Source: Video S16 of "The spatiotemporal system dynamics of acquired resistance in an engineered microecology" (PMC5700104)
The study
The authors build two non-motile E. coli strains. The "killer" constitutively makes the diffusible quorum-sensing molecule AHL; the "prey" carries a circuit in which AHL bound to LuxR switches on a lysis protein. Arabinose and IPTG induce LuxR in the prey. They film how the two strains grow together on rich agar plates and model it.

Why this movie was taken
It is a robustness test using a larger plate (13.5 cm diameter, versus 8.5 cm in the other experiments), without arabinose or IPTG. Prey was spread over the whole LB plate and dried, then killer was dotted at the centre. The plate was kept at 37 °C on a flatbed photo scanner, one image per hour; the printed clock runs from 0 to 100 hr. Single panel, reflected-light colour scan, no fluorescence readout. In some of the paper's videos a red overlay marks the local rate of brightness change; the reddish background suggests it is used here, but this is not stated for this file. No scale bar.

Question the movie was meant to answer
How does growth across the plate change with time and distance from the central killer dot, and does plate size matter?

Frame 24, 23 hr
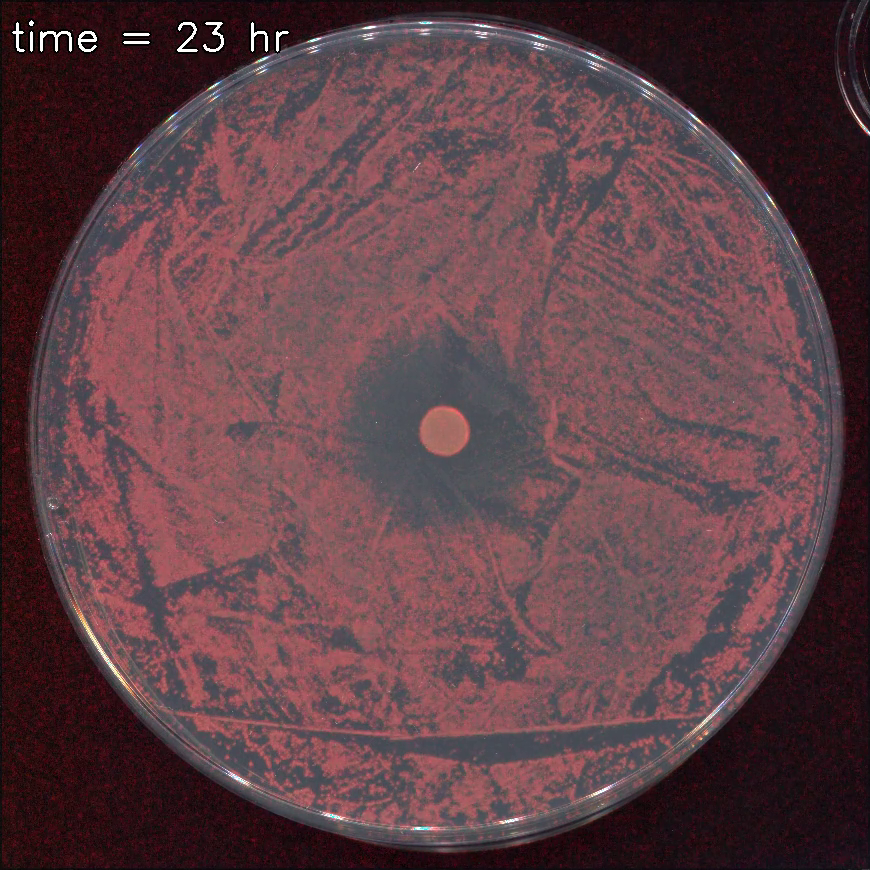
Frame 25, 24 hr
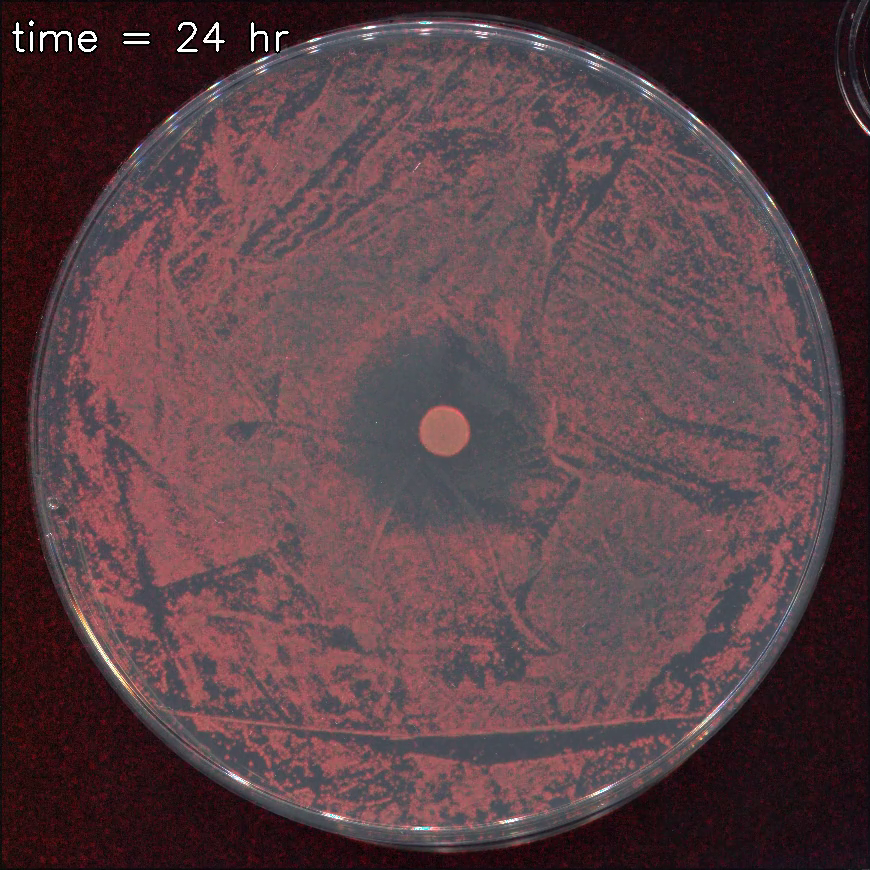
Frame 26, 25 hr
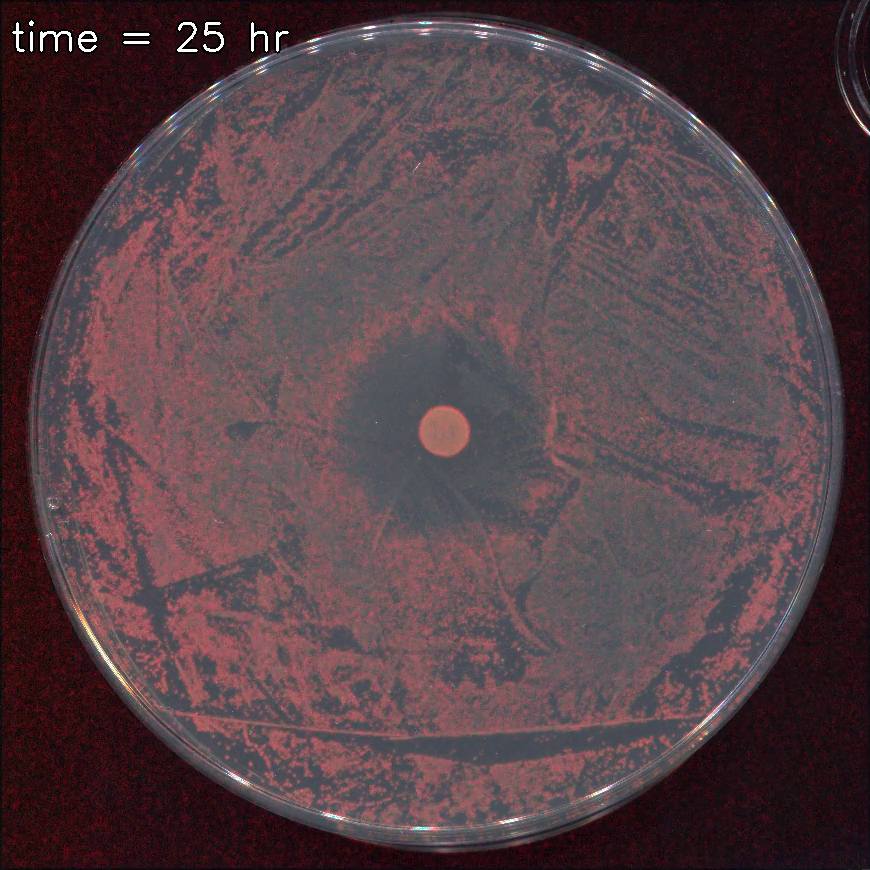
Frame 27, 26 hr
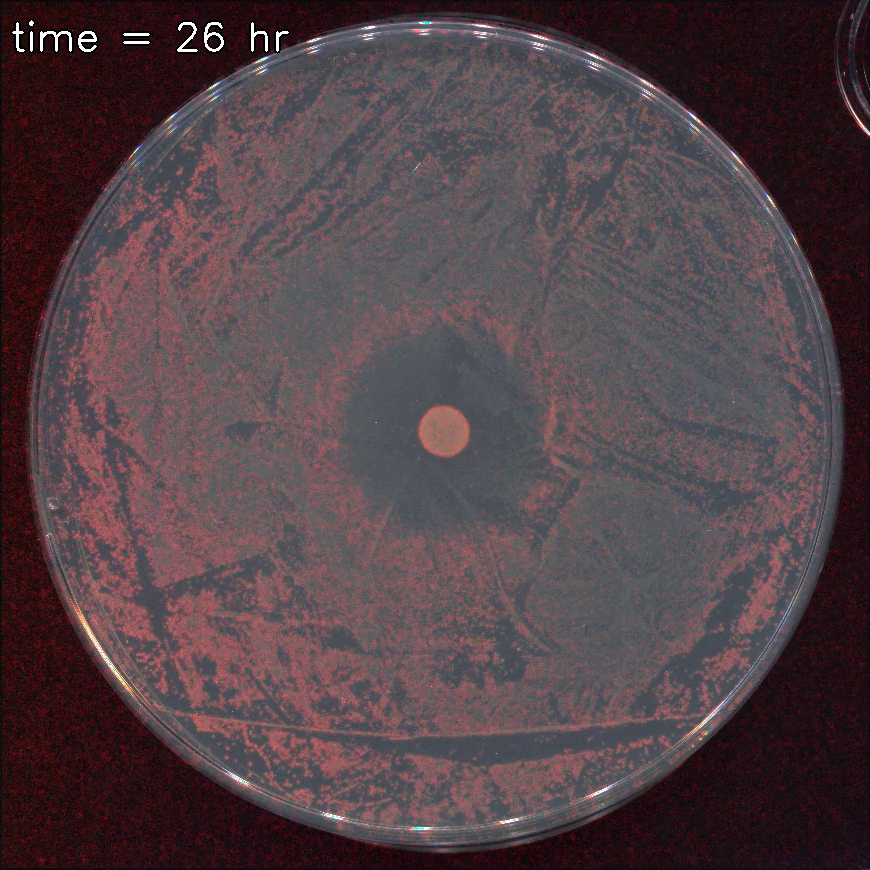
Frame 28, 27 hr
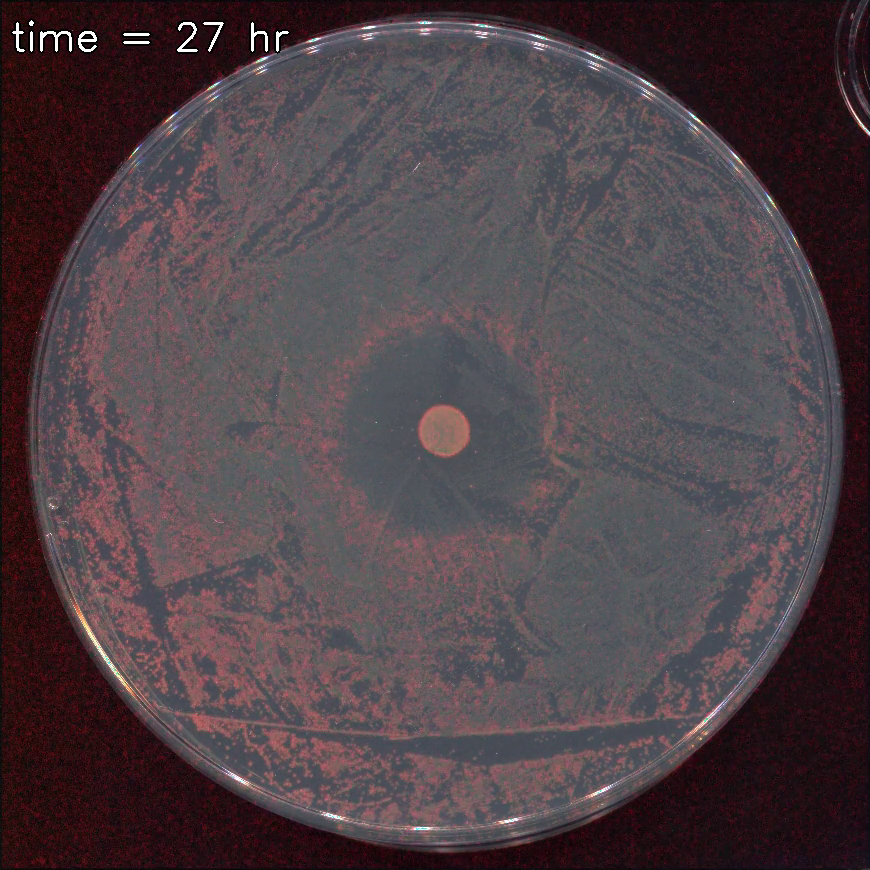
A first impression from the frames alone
Prey that stops growing last is the first to dim. Seen: at 23-28 hr the left side of the lawn and the collar around the zone keep their growth signal longest, while the dense lower-right sheet goes quiet by about 24-26 hr. Yet the ring at the zone's edge loses brightness first (31-34 hr), followed by the left side (35-40 hr). The notes' measurements identify these later overlay signals as losses. This runs against the earlier suggestion that cells starved longest deteriorate first. Inference: recently active cells may enter stationary phase less protected and then lyse or shrink; the lysis gene may fire only in cells still able to make protein; or one side may differ in temperature or moisture, which would both delay arrest and change reflectance.

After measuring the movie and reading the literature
Last-to-stop prey dims first: not a local rule
Two parts of the bacterial lawn that stop growing late also fade early, but place by place the stopping time says little about the fading time, which follows position on the plate and, over part of it, a spreading fading wave that the authors already describe.

What would settle this cannot be done on the film: no plate was rotated, nothing was stained or counted, and there is one large plate. Causes are therefore untested.

The reader noticed that the collar round the killer zone and the left of the lawn were last to stop growing and early to fade. In the overlay-free green channel these facts are real. The left falls from 89.6 to 86.3 between 34 and 42 h with a flat background. The collar starts fading at 30-32 h in 8 of 8 sectors.

As a rule for individual places it fails. Across 1875 patches, later arrest goes with earlier fading only weakly (rho -0.28 or -0.35) and nearly disappears once position is considered (-0.08). Rotated maps do as well 22-25% of the time; sectors split four negative, one zero, three positive; inside the collar the order reverses. In held-out prediction, arrest and biomass explain 0.20 of fading time, position 0.74, both 0.75. The caution is that arrest also varies smoothly across the plate, so position could absorb part of a true effect.

The better account is spatial. Loss begins in the north-west collar, rings the zone, meets a patch from the upper-left rim, fills the left by 36-37 h and rounds the bottom by 40 h. But outward movement beyond the collar is clear in only 3 of 8 sectors. Four lean inward, and the right fades slowly and broadly. Other plates are mixed: outward in 8 of 8 sectors in S4 and S14, 0 of 8 in S15; prey alone (S5) makes an off-centre wave. The late-growing, early-fading ring appears in S4 and S14, not S15. S4 and S5, the two plates that could be tested, show no arrest-fading link. Against a simple reading, both brighten slightly again before fading, with opposite relations to its timing.

The authors already report the wave, list S16 as showing it, suggest prey death and leave the trigger open (Fig. 2, S2, S3). A smooth temperature or moisture gradient remains a serious rival for the left-right difference. A lysis-plasmid rise near stationary phase (PMC2912849) is possible, though that paper saw no such rise with 0.2% glucose. PMC7273699 links faster prior growth to faster death in liquid, a different variable.

Rotating the plate, seeding a density gradient and counting live cells either side of the front would decide it. As it stands the finding is a partly real coincidence inside a known wave.

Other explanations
1. Recently active cells are less protected: ~0.1 as main cause. For: raw rho about -0.3 in S16; collar; late gain vs dimming -0.27 in S4. Against: ~0 after position; rotation 22-25%; positive inside the collar; +0.61 in S5.

2. Lysis gene fires only in cells still making protein: ~0.1 for the ordering. For: no dimming ring in S6 (1 movie); small re-brightening before dimming in S4 and S5. Against: dimming about 20 h (S4) and 45-50 h (S5) after main growth ends. E-dependence is weak: Table S1 also lists no wave for PreyS2 (S10), from the group in which no E mutation was found, and the paper's S6 prey was chosen after killer exposure. S7, S10 not opened.

3. Lysis-plasmid dose rising near stationary phase (PMC2912849): ~0.2 as trigger within the best reading. Untested; in that paper plasmid yield did not rise with 0.2% glucose, the level in these plates, which counts against it until glucose is used up.

4. Temperature or moisture gradient across the plate: ~0.25 as cause of the left-right difference, delaying arrest and quickening dimming. For: smooth position R2 0.74. Against fixed scanner bias: start sites differ (S16 north-west collar and upper-left rim, S4 bottom, S5 lower centre), with the rim reflection at lower left in all three. No rotation, so open.

5. Scanner/overlay artefact: <0.03 for the loss (background flat; dense pixels lose more: left sparse 78.1 to 76.5, dense 94.3 to 90.8). The overlay does hide slow loss on the right.

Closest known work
Nearest: PMC5700104 (source, opened). Same wave and plates. Left over as new: only the measurement that arrest time adds almost nothing to position, S16's rim start, and that outward motion holds in 3 of 8 S16 sectors.

PMC7273699 (opened, passages): faster growth before carbon starvation gives faster death in E. coli. Differs: liquid culture, growth rate not arrest time, viability not brightness, no lysis circuit or wave.

PMC2912849 (opened, passages): P_luxI-E circuits lyse at high density without luxR/luxI, attributed to plasmid amplification near stationary phase; 1% glucose abolishes oscillations. Differs: population oscillations; no travelling front in the passages read.

PMC4627973 (search listing only): stationary-phase lysis under heat stress. Searches in checks returned no last-to-arrest, first-to-dim lawn.

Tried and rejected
- Red overlay as the measure: unsigned, lagged, misses slow loss.
- Five arrest/growth timings against dimming: signs vary. Time of half growth gives +0.18, up to +0.30 after position control (later growth, later dimming), against the reader's direction.
- Block bootstrap alone looked significant; rotation/reflection did not.
- S14 and S15 patch correlations (-0.96, n=7; -0.29, n=12) discarded as too few.
- My first wording, one front sweeping the whole plate at 4-5 mm/h, narrowed: the sector test supports it in 3 of 8 sectors.
- S6's outward ring is brightening; its 47 h loss hits nearly all radii in the same frame, so probably a scan step.
- mCherry absorption as cause of green loss: blue falls too.

